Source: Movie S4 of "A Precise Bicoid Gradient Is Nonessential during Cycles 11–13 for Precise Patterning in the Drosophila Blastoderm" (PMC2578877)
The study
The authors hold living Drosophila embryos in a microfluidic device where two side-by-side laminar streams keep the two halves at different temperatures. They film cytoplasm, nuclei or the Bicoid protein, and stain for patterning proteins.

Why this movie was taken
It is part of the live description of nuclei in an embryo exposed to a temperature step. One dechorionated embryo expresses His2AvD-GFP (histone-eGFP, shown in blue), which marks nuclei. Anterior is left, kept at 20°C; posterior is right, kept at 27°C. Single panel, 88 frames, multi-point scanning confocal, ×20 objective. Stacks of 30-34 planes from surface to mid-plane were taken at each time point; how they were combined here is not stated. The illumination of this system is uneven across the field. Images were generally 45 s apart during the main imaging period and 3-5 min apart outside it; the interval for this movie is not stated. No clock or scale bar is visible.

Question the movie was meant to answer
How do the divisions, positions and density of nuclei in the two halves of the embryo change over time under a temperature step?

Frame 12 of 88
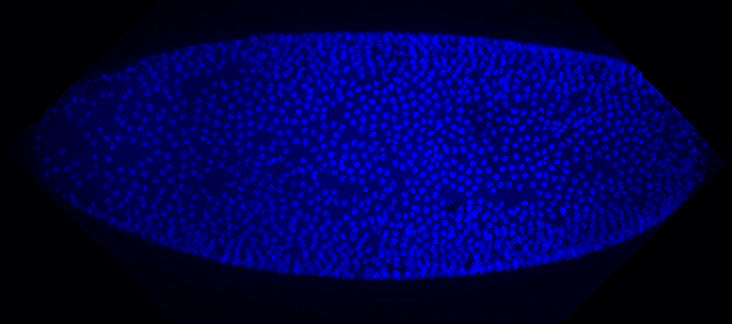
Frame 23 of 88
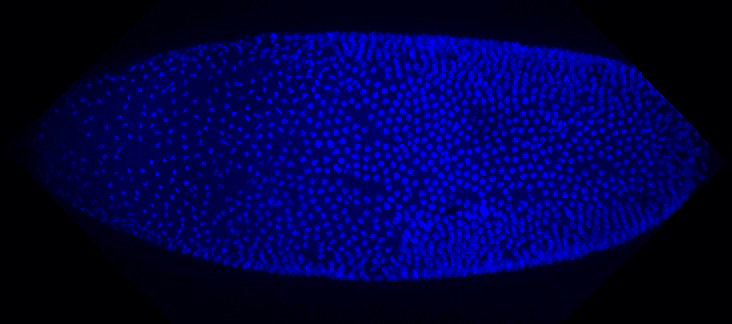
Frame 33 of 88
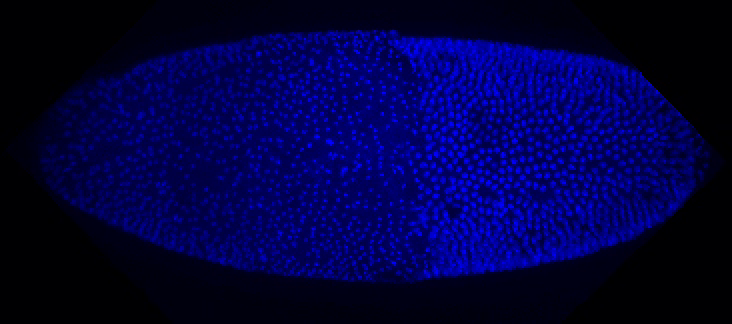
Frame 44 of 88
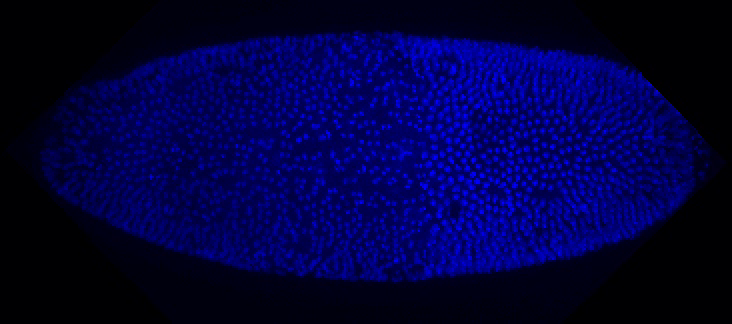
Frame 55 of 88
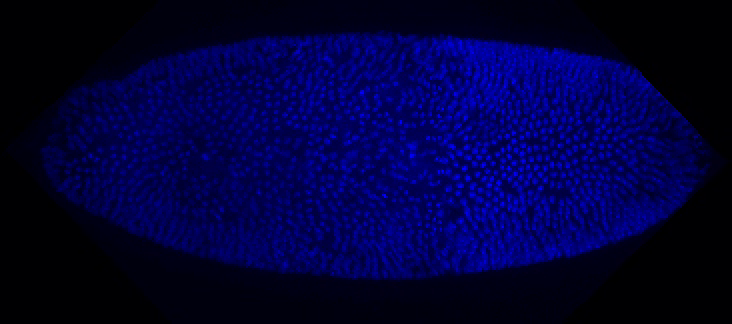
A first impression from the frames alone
A mitotic wave stops within one or two nuclei in a continuous cytoplasm. The frames show cool nuclei condensing and dividing from the anterior pole back to a sharp line, while the adjoining warm nuclei stay round and undivided. Temperature-dependent cycle speed predicts different timing, but not so narrow an arrest. Mitotic activity is known to spread through syncytial cytoplasm. Inference: the warm nuclei are in a refractory state (probably early interphase 14, with low String/Twine and Cdk1), so the line marks a cycle-number step rather than a physical barrier. The boundary nuclei began near mid-length, where the thermal step presumably lies. A temperature gradient is smooth over several nuclei, so a one-nucleus edge implies a threshold.

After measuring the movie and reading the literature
A division wave halts sharply at mid-embryo
In one fly embryo kept cool in front and warm behind, a wave of nuclear division sweeps the cool half and stops within about one nucleus of warm-side nuclei that show no detectable response; the paper already reports and pictures this cool-half-only division, and why it stops is untested.

First, what could not be tested: the cycle number of each half, any Cdk1 or Chk1 activity, membranes at the line, and a second embryo. One runnable test, nuclear density across the line before the wave, came out against a visible cycle-number step.

What is seen, in one embryo and one wave: cool anterior nuclei divide in order from the anterior pole, and the wave ends at a line near mid-length. All 5 cool distance bins lose about 40% of their bright nuclear area; none of 5 warm bins, out to 120 px, falls below 80%. The first warm row has one raw dip to 83% at frame 29, recovered a frame later. The change takes about one nuclear spacing, although the size classes are not pure. So the first reader's refuting sign, graded or delayed condensation in warm nuclei, was not detected by a measure that plainly detects it on the cool side. The wave also slows near the line, and the last cool row is about 4 frames late, but misassigned warm nuclei could add to that. Nuclei at the line are carried about 50 px rightward; that the line travels with them is supported only by eye at the lower margin.

Why it stops is inference. The likeliest reason (about 60%) is ordinary: warm nuclei cycle faster, had finished division thirteen and were refractory in cycle 14. Cool density fits one cycle short of the last in the uniform movie, and earlier waves under the same step cross mid-length. Against it: density across the line differs only about 1.1-fold beforehand, the warm half is sparser than a normal cycle 14, nuclear size is equal on both sides and near final-cycle size, both sides enlarge alike over frames 1-10, and the cool count rises only 1.4-fold. An extra cool-half division, or a physical break like the disrupted actin in Figure S7 and the line in the Bicoid movie, remains possible. 'Continuous cytoplasm' was assumed.

The paper already reports that only the cool half divides, and Figure S4 plots this embryo with the edge plain in its images. The nearest other paper opened, PMC3813724, already models refractory nuclei in mitotic waves. What is left is a measured width and the lack of a warm response, in one embryo. Figure S11 and several others were not opened, and no calls remain.

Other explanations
1. Both sides were in the same cycle and the cool half made an extra or density-driven division: about 18%. For: points (a), (c), (d); the paper's wording 'corrected for nuclear density' (Figure S4). Against: density differs only about 1.1-fold at the edge, too little to predict so sharp a line; cool density matches S2's next-to-last cycle.
2. Physical discontinuity (actin disruption, compression, fold or early membranes) blocks the wave: about 15%, more as a contributor. For: Figure S7D-E, disrupted and compressed actin at a density border in one fixed embryo at 27/17 °C with reversed polarity; S6's line; possible lag of the last cool row. Against: S3 waves cross mid-length. No membrane marker here, so 'continuous cytoplasm' is an assumption.
3. Direct thermal threshold at the stream interface: about 5%. For: edge near mid-length, about 57% egg length at frame 32. Against: S3 waves cross; nuclei at the edge are carried about 50 px.
4. Imaging or projection artefact: under 2%. Single nuclei are resolved on both sides and the change is in area, not brightness alone.

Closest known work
PMC2578877 (source, opened in part): the same embryo and half-only division, reported and plotted. Left as new: only the measured width of about one nucleus and the absence of a warm-side response.
PMC3813724 (opened, passages only), the nearest other paper: mitotic wavefronts in normal syncytial embryos, modelled with a refractory period equal to interphase. Same refractory idea; no temperature step or arrested front in the passages read.
PMC5374399 (opened, keyword passages and search abstract): maternal-haploid embryos, nuclear densities varying over threefold; nothing on a regional border retrieved.
PMC3616919 (opened by keyword, no match).
PMC7608951 (search abstract only): embryos arrested two cycles early still start MBT events, against a simple density threshold.
From memory, not found in ten searches: ligated embryos and Cdk1-wave papers.

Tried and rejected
Strip-by-strip logistic fits gave unstable widths; replaced by pooled distance-from-edge bins. Frame 31's classified edge was badly drawn (x from 346 to 422), so frames 32-34 were used. Doubling by count failed in the cool half: 7.6 to about 11 per 1000 px2, from stretching, missed daughters or nuclear loss; unresolved. S3 area-fraction curves are noisy; the crossing claim rests on its kymograph, frames and Figure S3. My earlier statement that the edge moves as a material line is narrowed, since the backtracked path follows nuclei by construction.

